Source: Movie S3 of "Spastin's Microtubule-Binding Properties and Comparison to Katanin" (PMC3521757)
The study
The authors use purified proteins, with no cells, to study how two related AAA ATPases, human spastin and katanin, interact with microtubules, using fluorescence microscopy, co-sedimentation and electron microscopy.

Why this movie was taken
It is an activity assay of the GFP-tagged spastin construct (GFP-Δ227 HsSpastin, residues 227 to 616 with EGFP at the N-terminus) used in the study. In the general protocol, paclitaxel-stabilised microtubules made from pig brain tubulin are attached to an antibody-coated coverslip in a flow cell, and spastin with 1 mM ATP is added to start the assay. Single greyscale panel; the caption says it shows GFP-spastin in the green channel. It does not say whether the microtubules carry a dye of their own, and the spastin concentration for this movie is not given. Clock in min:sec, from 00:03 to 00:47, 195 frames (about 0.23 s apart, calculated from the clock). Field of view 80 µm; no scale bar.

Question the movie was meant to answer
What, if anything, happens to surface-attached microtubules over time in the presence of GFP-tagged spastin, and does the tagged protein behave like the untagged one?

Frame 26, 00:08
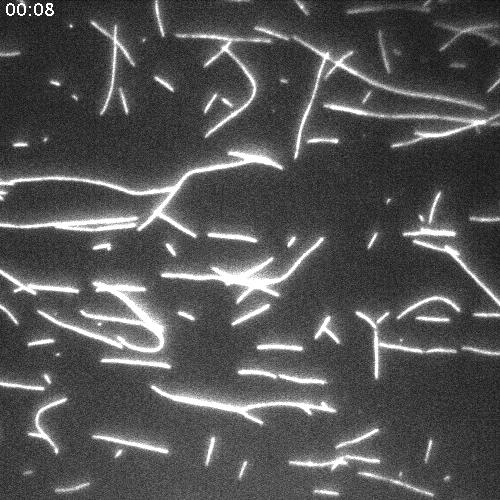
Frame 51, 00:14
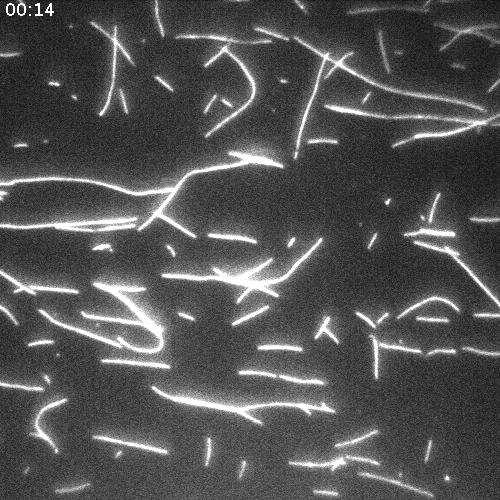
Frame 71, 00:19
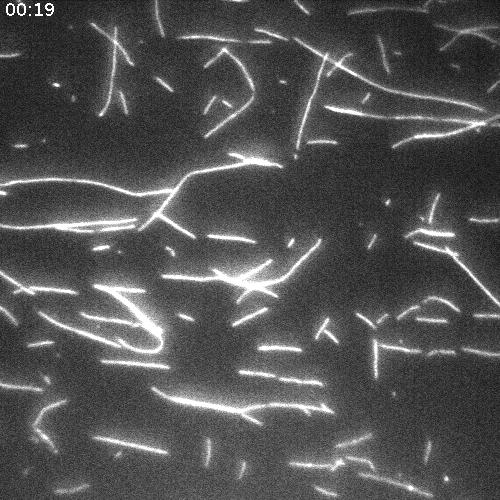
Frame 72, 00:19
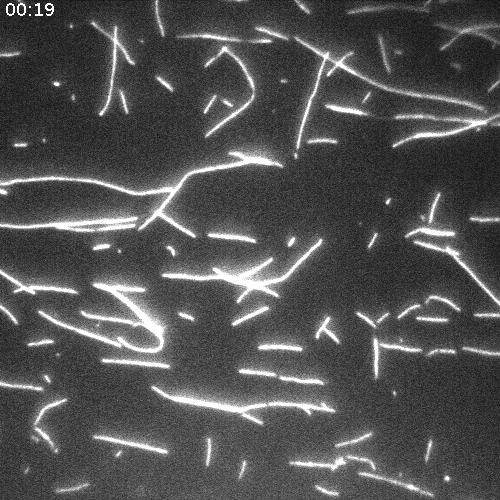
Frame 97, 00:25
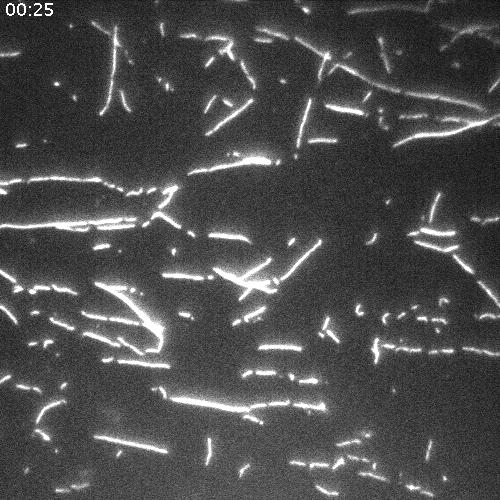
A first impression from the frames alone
A short microtubule bends progressively into a hook, then parts at the bend. Frames: the piece is a straight rod at first, slightly curved by about frame 50, hooked by frames 67 to 73, an inverted V with a weak apex near frames 78 to 84, then only a small piece or dot by frame 95. Established: an intact microtubule is far too stiff to bend this sharply over 1 to 2 µm without strong force. Inference: spastin may soften one stretch, perhaps by removing tubulin from one side, so that a hinge forms seconds before the cut. The order bend, then hinge, then break would be a visible precursor of severing, and one that needs no pre-existing curvature.

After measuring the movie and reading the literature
Some spastin-coated microtubules bend before they break
In one severing movie a short, straight microtubule coated with spastin bent into a right-angled hook over about six seconds, held it for about three seconds and then collapsed; 4 of 16 short microtubules clearly did something like this, 3 more did so weakly, and 9 did not.

What could not be tested comes first. Only GFP-spastin is imaged and the display is clipped, so tubulin loss at a hinge cannot be measured. No matched control movie exists. The sample is 16 short rods in one movie, classified unblinded.

What is seen: a lone microtubule about 2.1 µm long, straight for 30 frames (bow 5-6°), curves to 36° by frames 46-53 and about 65° by frames 70-77. A rendered two-arm fit gives 34° at frame 48, 48° at frame 72 and about 100° from frame 74. It holds this inverted V for some 12 frames. Eight straight rods read 2-15° over frames 30-85. A refocus at frames 71-72 just precedes the last fast step, but not the slow bend.

The reported ending is not confirmed. No gap opens at the apex. At frames 86-87 the V collapses into a short blob along the right arm, and about 82% of the light remains, whereas losing the left arm should remove about 43%. Folding with some loss fits better than a cut at the hinge. No weak apex is seen at frames 74-84, within the limits of clipping.

The bend is not unique, but it is a minority behaviour. Four of 16 rods (20, 18, 30, 11) clearly bend by at least 30° from a straight baseline before any gap; three more (V, 22, 28) are weak, because two were already curved by the same measure and one bends largely while fragmenting. Nine do not bend first. Only two of the seven benders, V and 22, part at or near the kink. Rod 30 stays bright at its bend, rod 18's bent arm fades, and a fragment of rod 25 keeps an 80° hinge for some 30 frames without parting. Bending is thus neither necessary nor sufficient for severing here, and it is not shown to mark the cut.

The cause is inferred. Intact microtubules are too stiff for this, so the wall has probably changed; tubulin removal by spastin is the simplest reason. Stress from the spastin coat, partial detachment, or two superposed microtubules in this one rod remain possible. Microtubules in low-dose spastin look unbent over six minutes, but they are few and seen in six frames.

The paper reports a lag and then rapid severing; the passages read and Fig S2 do not mention bending. The nearest paper opened, PMC13229199, describes tubulin extraction before severing, and softening would follow naturally from that. What is left as new is the visible bend-then-break sequence in some rods. The older spastin and katanin papers most likely to mention it could not be opened, so its absence from print is not established.

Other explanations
1. Stress or compaction from the spastin coat, bending without tubulin loss: about 15%; not excluded by GFP-only data.
2. Loss of antibody contacts at one end, with the free part swinging: probably contributes; as sole cause about 15%, since alone it should pivot a straight rod, not bend it.
3. Two overlapping microtubules pivoting separately in rod 20: about 10%. No second end or crossing is seen and its brightness is not above other short rods (164 v 106-171), but these values are clipped. It would not readily explain thin rods 11, 28 and 30.
4. Refocus, drift or out-of-plane rotation: coincides with the final step only; under 5% for the whole event.
5. Noise: under 1% for rod 20; a real concern for the three weak cases.

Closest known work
Nearest opened: PMC13229199 (by keyword), spastin 'nanodamage', i.e. tubulin extraction before complete severing. Same proposed cause; its keyword hits contain no bending precursor. What is left as new is only the visible bend-then-break sequence in part of the rods.
PMC9294387 (review, by keyword): nanodamage by spastin and katanin, and severing enzymes recruited to bending sites; there the bend comes first, as a site.
PMC6618852 (by keyword): katanin depolymerisation; 'bend' concerns the enzyme hexamer, and titles in its reference list link cofilin-induced actin flexibility to severing, an analogue in another polymer.
PMC3521757 (source, by keyword): lag then severing, no bending.
PMC10095862 (abstract only): katanin possibly attracted to locally deformed lattice at crossings.
Not available: PMC6510489 and PMC1302080 (tried; from memory Vemu 2018 and Davis 2002). Roll-Mecak and Vale 2005 and ref 8 did not turn up. From memory these are the likeliest places for a mention of bending; unchecked.

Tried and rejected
Early crops and polyline fits that took in a neighbouring rod or folded on themselves were discarded; results rest on checks. Hinge dimming: not measurable because of clipping. Dimming as a predictor: negative, benders fall to 0.73-0.91 of early peak by f66-70 and straight or unbent-at-first-cut rods to 0.76-0.92. Drift and duplicate frames excluded. Rods 10 and 27 were not classified. The 16 rods were classified by eye plus bow angle, unblinded, and the 30° cut-off was set after seeing the data.

